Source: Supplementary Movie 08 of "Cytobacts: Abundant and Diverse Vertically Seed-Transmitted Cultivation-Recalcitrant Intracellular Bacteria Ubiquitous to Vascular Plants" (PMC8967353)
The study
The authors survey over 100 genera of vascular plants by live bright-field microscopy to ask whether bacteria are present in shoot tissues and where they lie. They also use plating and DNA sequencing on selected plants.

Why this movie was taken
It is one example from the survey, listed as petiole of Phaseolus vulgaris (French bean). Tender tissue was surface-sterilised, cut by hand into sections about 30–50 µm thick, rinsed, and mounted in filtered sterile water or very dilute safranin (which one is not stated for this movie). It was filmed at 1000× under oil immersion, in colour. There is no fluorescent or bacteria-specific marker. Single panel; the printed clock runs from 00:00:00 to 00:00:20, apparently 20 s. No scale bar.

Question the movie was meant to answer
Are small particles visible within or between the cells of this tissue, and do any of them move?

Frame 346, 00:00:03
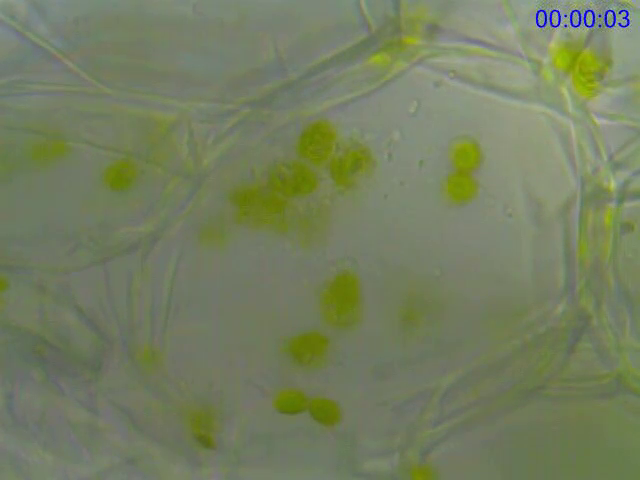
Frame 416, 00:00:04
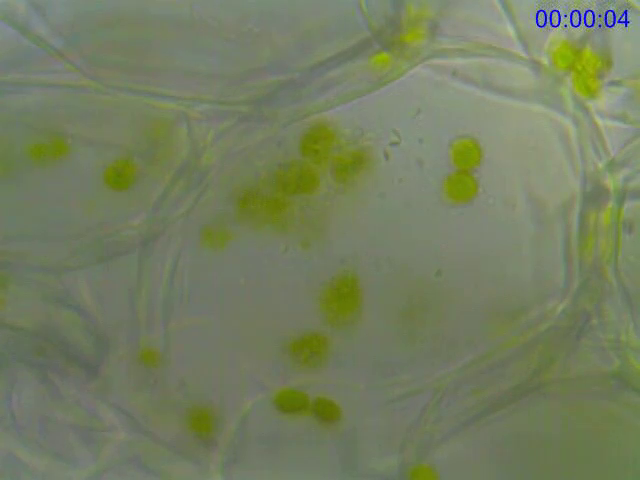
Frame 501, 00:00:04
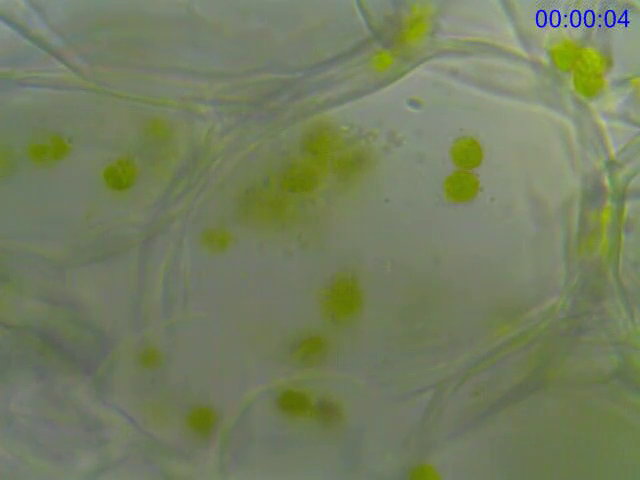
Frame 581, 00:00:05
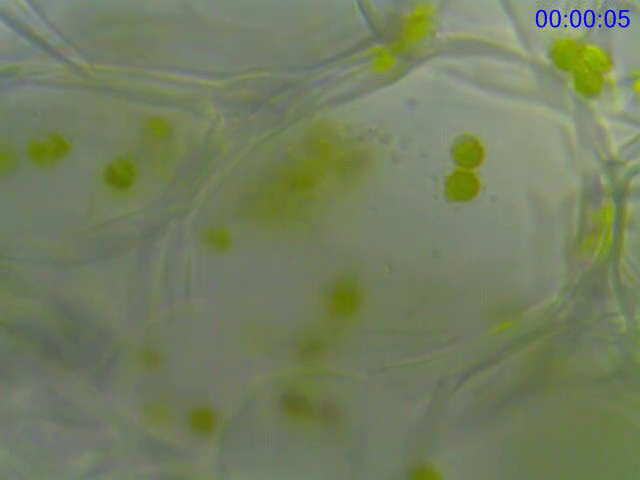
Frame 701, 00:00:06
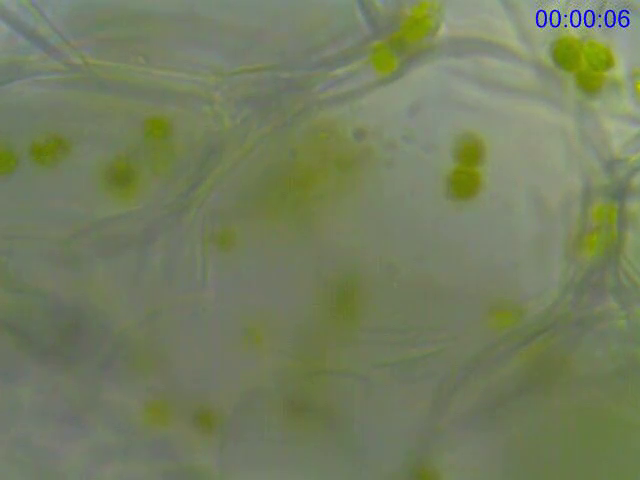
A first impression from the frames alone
The rod under the upper wall turns freely but keeps a small home range. Seen: whenever focus returns to this depth (about frames 346-705, 921-999 and 1351-2056), a rod or oval of similar size is in nearly the same spot. My rough reading of the contact sheets is a scatter of about half a chloroplast width or less over about 17 s, although its tilt changes many times. Inference: the summary's free diffusion estimate for this rod (0.3-0.5 µm²/s, assuming 5 µm chloroplasts) predicts a typical wander of about one chloroplast width over that time. If it is one body, it may rotate freely while its translation is caged. Possible causes are a tether to the wall or cytoplasm by one point, a pocket between membranes, or a soft gel. This would change the reading from free suspension to attachment or confinement. Caveats: the rod was not followed through the blurred phases, so identity is assumed, and a single free track can stay close to home by chance.

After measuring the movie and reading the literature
A spinning rod that barely leaves home
One bacterium-sized rod in a cut bean cell turns freely for about 18 seconds while its centre stays within a patch about three micrometres wide, but one such track, picked because it stayed put, is not enough to prove that anything is holding it.

The decisive test came out unclear, so that goes first. The first reader asked for a displacement plateau at fixed focus. Frames 1333-2053 give no significant preference for a trap (p=0.36), but that test had only 14% power, so it neither supports nor refutes a cage.

What is seen: in 1 of 1 rods followed, in one cut petiole cell, a bacterium-sized rod inside the upper wall is found at the same spot in the sharp phases. From frame 233 to 2053, about 18 s, its centre varies by about 4 pixels per axis, with negligible drift. A faint body persists through most blurred stretches, so it is probably one rod; but a wider search radius loses it, and the tracker can rest on background. Its tilt decorrelates within about half a second and covers about 316 degrees.

What is untested or undecided: why it stays. For a cage, whole-track displacement flattens after about 2 s and free diffusion is disfavoured (p=0.013; 0.02 on good-contrast frames; 0.015 on frames 233-705). In Video_9, the only in-plant comparison, the rod is quieter for its mobility than 22 of 22 tracks at 4.7 s and 8 of 8 at 7.2 s.

Against a cage: the rod was chosen among roughly ten visible particles because it stayed, and none of the call-28 p values survives a tenfold correction. In open liquid (Video_1), 15 of 221 and 7 of 85 tracks at those durations spread no more than this rod, and about 5 and 8 after scaling. It lies in the quiet tail of free particles. That control is lenient, since tracks that survive linking favour quiet particles, and only two last 18 s.

A wall tether by one end is unlikely: the centre, not either end, is the stillest point. Short-time mobility is near what I expect in water (inference; scale assumed). I put chance Brownian motion at about 65% and a weak pocket at about one in four.

The source paper reports motile particles in French bean and bacteria adhering to organelles, without tracking in the passages read. Figure 1, Supplementary Figure 1 and Supplementary Table 1 were opened and do not show this movie. Earlier papers by the group call such motion Brownian-like. The nearest known result is confined, rocking rods on artificial membranes. Nothing here identifies the rod as a bacterium rather than an organelle or debris.

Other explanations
1. Weak confinement in a pocket, gel or membrane-bounded layer (about 27%). For: whole-track plateau near 60-70 px^2; trapped model preferred, relaxation about 1.2 s, 92% power at that setting; frames 233-705 p=0.015; 0 of 30 Video_9 comparisons scaled lower. Against: not detected on 1333-2053 (p=0.36, power 14%); no visible compartment; uncorrected selection.
2. Tether by one end to the wall (about 3%). Against: the centre is the stillest point. Variance is 16.8 px^2 for the centroid, 23-25 at 3 px along the rod and 50-54 at 6.5 px. A pinned end should vary least. A long flexible tether is not excluded.
3. Different rods, or a tracker resting on background, in blurred phases (about 5%). For: empty seeds also stay put and the wide-radius backward run loses the rod. Against: a rod of similar size is at the spot in the sharp phases, and a faint body in most blurred frames.
4. Active swimming: no directed runs were noticed by eye; not tested by a separate measurement.

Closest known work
Nearest opened: PMC6354740 (passages): E. coli and rods on lipid membranes; translation confined with rocking rotation through transient adhesion. Same physical idea; differs in being a defined artificial membrane, with slower diffusion (0.05 um^2/s for E. coli) and many tracks. What would be left as new is a caged, freely turning rod inside a plant cell, which is not established here.
PMC4038436 (passages): banana tissue sections; motile particles of 1 um or less in cells, called Brownian-like. Same kind of object and method; no trajectory measurements in the passages read.
PMC7912260 (passages): same group; cell cultures with particles in 'slow motion or active motility', including vacuolar particles. No confinement measurement in the passages read.
PMC12122750 (passages): time-lapse of intracellular bacteria in tobacco; no caging in the passages read.
PMC4455319 (abstract only): bacteria in the wall-membrane space of banana; no tracking mentioned.

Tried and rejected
A first free-versus-trapped fit with 15-25 simulations favoured trapping on the whole track; it was redone on a grid with 600 simulations after a crashed attempt. White-noise simulation gave p=0.005-0.008 for the whole track and p=0.04-0.15 for frames 233-705, but it ignores tilt-correlated centroid error. Hand-seeded neighbours were not usable as clean controls: p3 jumped to a chloroplast edge and rod 2 swapped with neighbours. Automatic linking in the main movie gave only 4 tracks of at least 2 s. Tests that could not be run: minutes of fixed focus, many rods in this cell, and a depth measurement.

